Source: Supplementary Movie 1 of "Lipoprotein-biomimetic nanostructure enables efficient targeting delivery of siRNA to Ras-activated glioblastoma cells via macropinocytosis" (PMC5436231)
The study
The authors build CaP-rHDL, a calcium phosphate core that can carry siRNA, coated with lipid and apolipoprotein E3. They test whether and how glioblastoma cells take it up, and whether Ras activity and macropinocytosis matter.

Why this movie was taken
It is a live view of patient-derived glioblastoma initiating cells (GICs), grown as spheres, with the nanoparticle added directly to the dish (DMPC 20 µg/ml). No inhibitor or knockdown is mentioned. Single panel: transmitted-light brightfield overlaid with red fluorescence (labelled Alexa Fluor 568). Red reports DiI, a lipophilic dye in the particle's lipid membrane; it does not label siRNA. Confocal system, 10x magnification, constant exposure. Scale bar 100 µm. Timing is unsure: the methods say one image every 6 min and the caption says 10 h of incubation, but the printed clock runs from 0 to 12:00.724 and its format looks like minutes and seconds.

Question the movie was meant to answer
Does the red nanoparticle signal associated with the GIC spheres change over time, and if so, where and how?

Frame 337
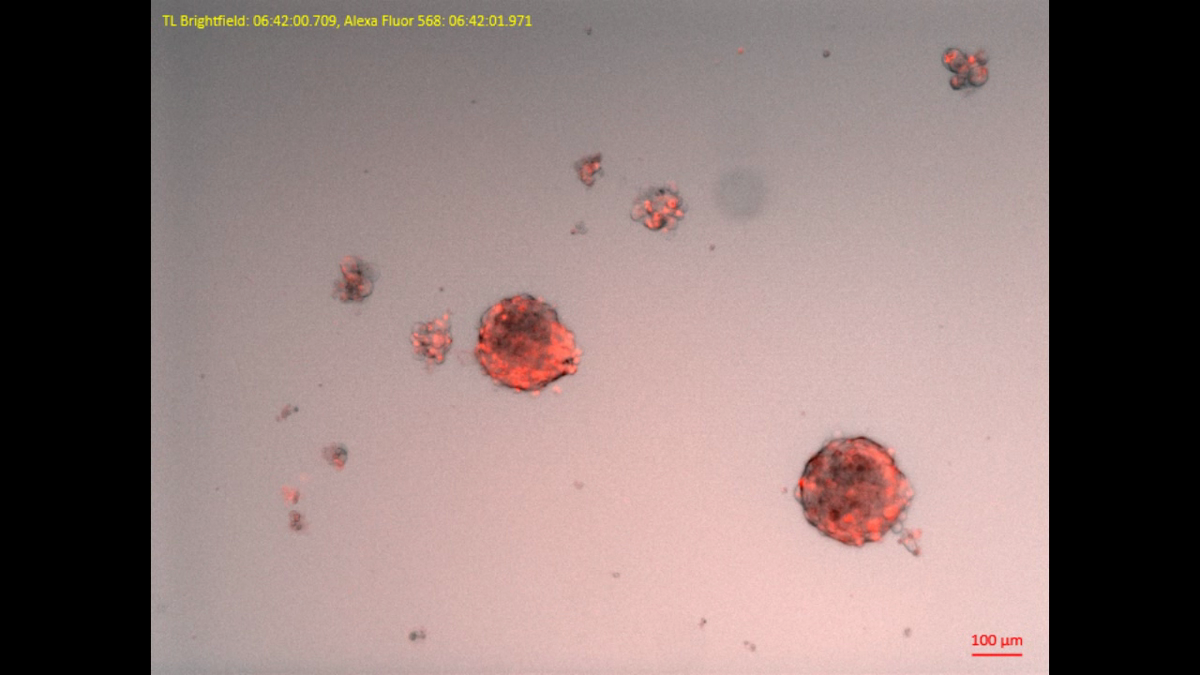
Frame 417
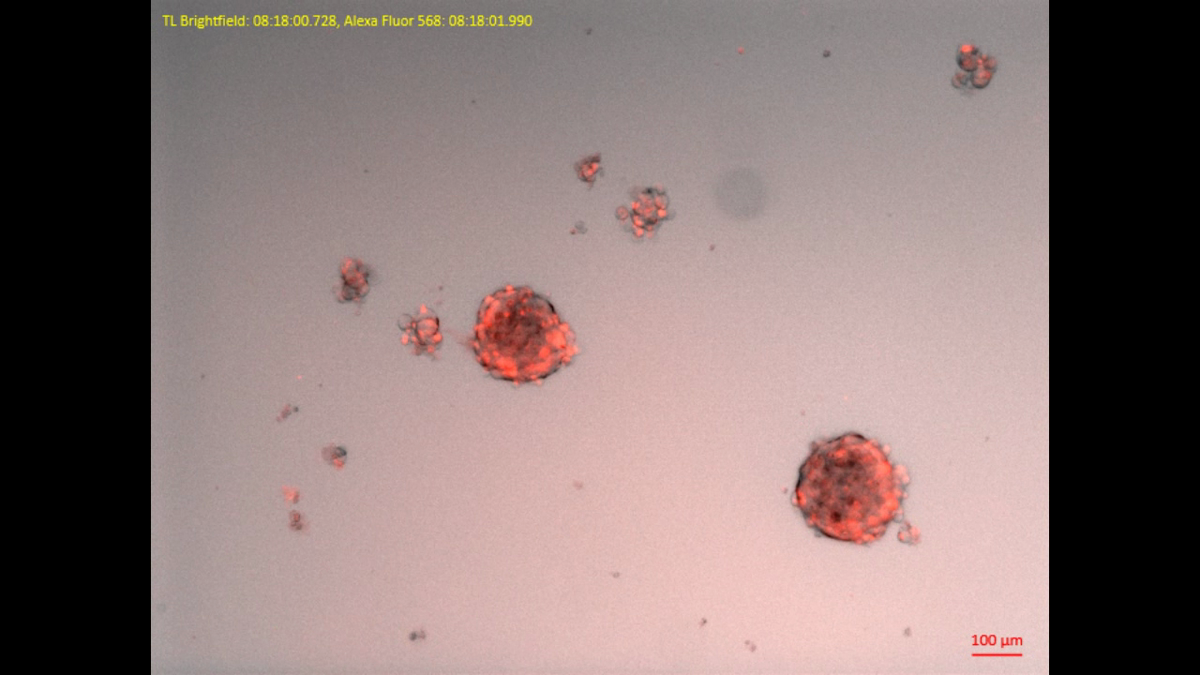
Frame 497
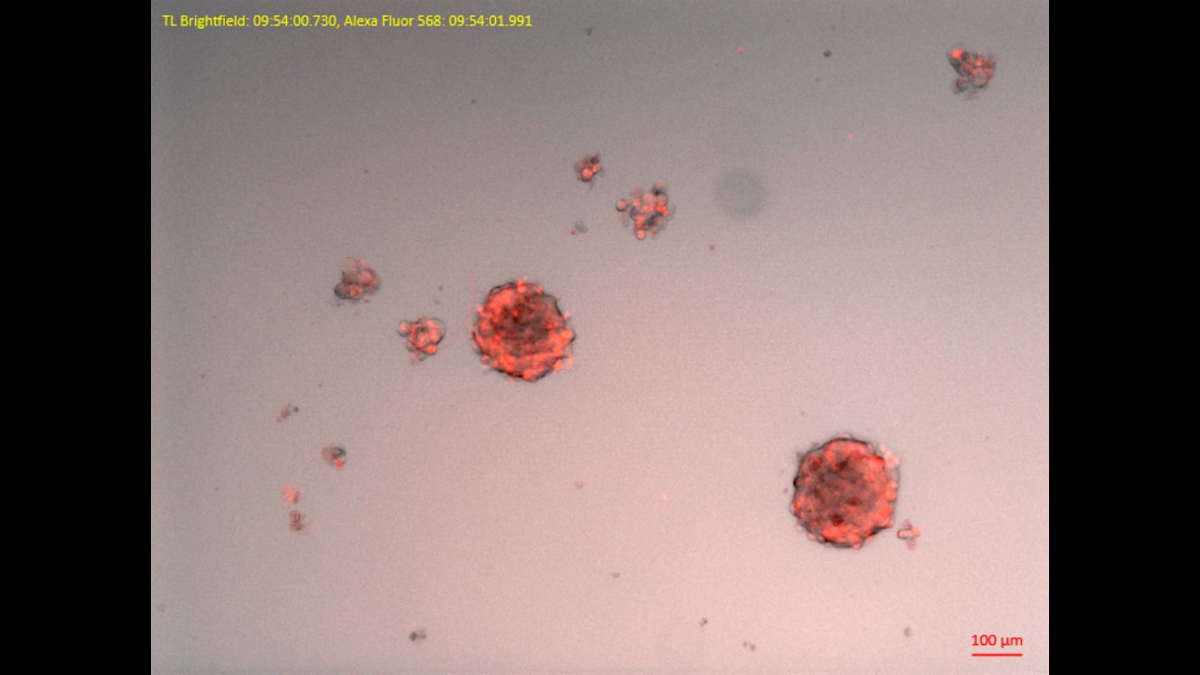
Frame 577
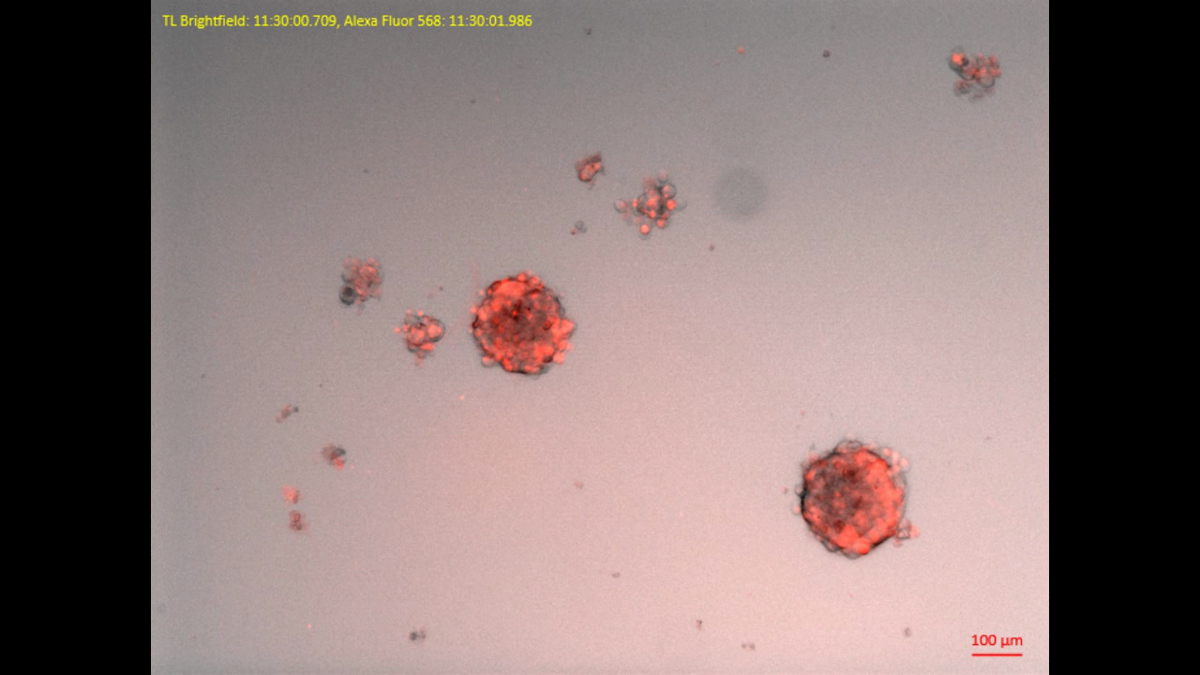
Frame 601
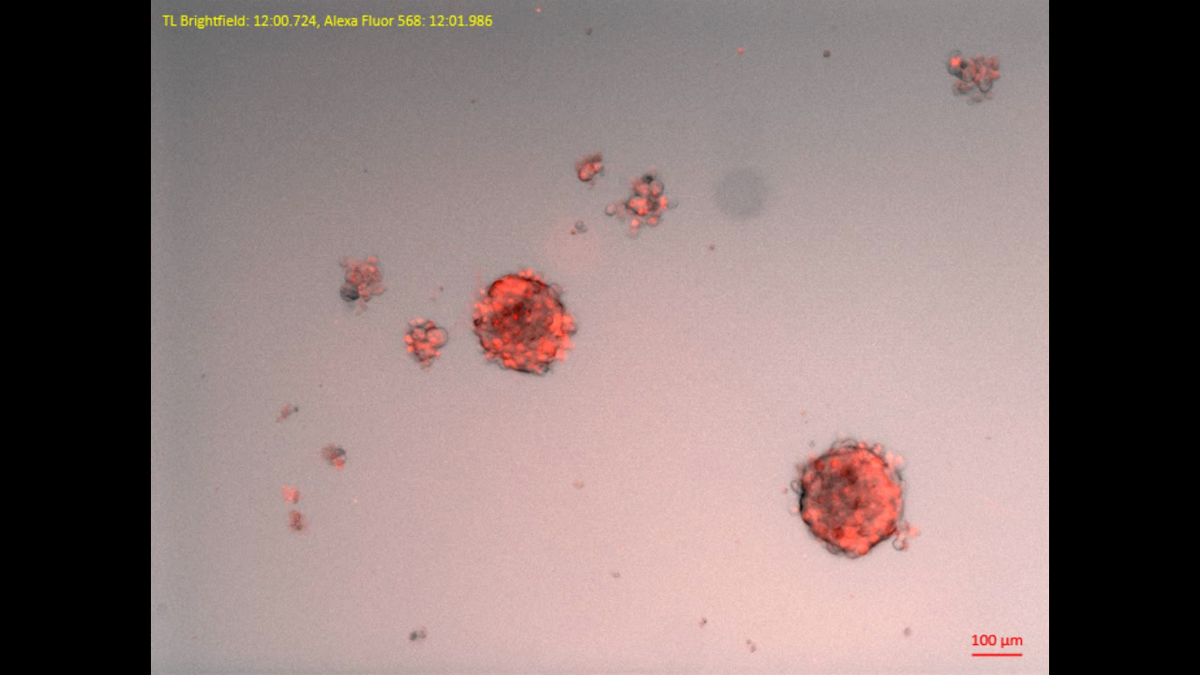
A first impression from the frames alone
DiI-bearing strands leave the central sphere: one to a neighbour and a later one into open medium. Seen: a faint strand spans the gap early on. From about 6 h it carries DiI and looks broad or fan-like at the sphere (clear at frames 395-429). From about 9 h 18 min a second thin labelled line extends from the same flank into medium with no partner. Established: glioblastoma cells make long membrane protrusions (PMC7226329), and DiI moves laterally in membranes. Inference: particle lipid, or particle-loaded vesicles, could pass between cell groups along such a bridge, so some labelling would be hand-off and not direct uptake. The late strand with no target suggests outgrowth more than a thread stretched between separating aggregates. Matrix coated with particles remains possible.

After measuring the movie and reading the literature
Dye-stained strands beside a glioblastoma cell sphere
In one movie, a thin strand joins a ball of brain-tumour cells to a neighbouring clump and slowly stains with nanoparticle dye, and a second stained strand appears later; what the strands are made of, and whether they carry dye between cells, was not tested.

What the strands are, and whether they carry dye between cells, could not be tested: the movie has no membrane, actin or matrix marker and no separately coloured donor cells. What follows rests on 1 bridge and 1 late strand at one sphere in one movie.

Seen: a faint dark bridge joins the central glioblastoma sphere to the lobed cluster from 0.6 h, well above a control strip. Dye on it rises slowly and is clear at 8-9.5 h. At about 9.2 h a second strand appears at the same flank, in red and brightfield together, and its tip advances 51-69 um in 72-84 min, then stops gaining. The tip measure is rough, but an independent fixed-window measure shows the same onset. Codec bleed does not explain the brightfield ridge.

The hand-off idea is not supported as the main route. The bridged cluster had half its final dye at 2.4 h and nearly all by 4.1 h, before the bridge was clearly red, and 5 of 5 aggregates without a visible bridge also stained. Against this, the bridge was physically there throughout, weak early label cannot be excluded, and the bridged cluster ended brighter than the 4 other clusters. A minor contribution stays open.

The late strand does not by itself prove outgrowth. The first image shows a dark streak of about 110 um from the cluster into medium, though only in 1 of 121 images. One thin line with no visible cell body reddens steadily from about 4 h while shifted controls stay near zero; it may be an out-of-focus process, and unlike the bridge it is invisible in brightfield. Bridge contrast fell in both channels as the late strand appeared, just after the gap nearly closed, which hints at re-drawn material; gap width and focus also changed. The tether test was negative.

I lean to pre-existing adhesive threads or tethers (about 45%) over living tumour microtubes (about 35%), with focus or movement next (about 15%). These are inferences.

The paper mentions only time-dependent accumulation; Fig. 5, Supplementary Fig. 4 and Movie 2 show no strands. Microtubes linking patient-derived neurospheres (PMC12916726) and liposome exchange through glioblastoma nanotubes (PMC6920177) are published. New here is only a live view of particle dye collecting on one such strand, so interest is modest.

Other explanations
1. Living membrane protrusions (tumour microtubes or nanotubes), about 35%. FOR: patient-derived neurospheres form TMs that link spheres; TMs last hours to days, the bridge about 11 h; the late strand lengthened 51-69 um in 72-84 min, then stopped gaining. AGAINST: the bridge was there before label; little substrate for growth in suspension (inference). Decisive actin or membrane test not available.

2. Late strand brought into focus or view by sphere movement, about 15%. FOR: single plane, red and brightfield together, flank bulge just before. AGAINST: sphere-rim texture shows no sustained rotation (-3 to +5 degrees per image, frames 401-601; in-plane only), progressive lengthening.

3. Codec or display bleed, or other, about 5%. AGAINST: independent brightfield ridge and control strips.

Dye hand-off along the bridge is a separate question from identity (about 15% as main route; a small share is not excluded).

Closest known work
Nearest: PMC12916726 (opened): patient-derived glioblastoma neurospheres with tumour microtubes linking neurospheres, in brightfield time-lapse. Same: strands between spheres. Differs: no nanoparticle or DiI.
PMC6920177 (opened): mApoE/chlorotoxin liposomes in U87-MG nanotubes and exchanged between cells (8.2% of acceptor U87 positive). Differs: adherent cells, fixed images and FACS, real transfer test.
PMC8878036 (opened): review of nanomedicine transfer by nanotubes, spheroids included.
PMC7226329 (opened): review of TM/TNT sizes and lifetimes.
PMC7432950 (opened): MCF7 spheroids; nanotubes and adhesive amyloid fibrils during aggregation.
PMC8399891 (abstract listing only): DiI stable in PLGA particles, which is against easy dye leakage, though for another particle.
Left as new: only the live view of particle dye accumulating on one inter-sphere strand and one late strand, of unknown identity.

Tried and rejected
Gap-area mean red was dominated by dark halos and showed no bridge excess over flank controls; replaced by ridge contrast. Tether test: displacement correlation of sphere and bridged cluster 0.19-0.49 to 9.2 h, about -0.1 later, no clearer than unbridged pairs, so no mechanical link was shown; this counts against a taut tether. Sphere rotation: none sustained. A drifting speck ahead of the late tip as a pulling load: it moved right while the strand stayed. First tracking script returned nothing, rerun as a check. Moving puncta: not testable at 6 min and 2 um/px.

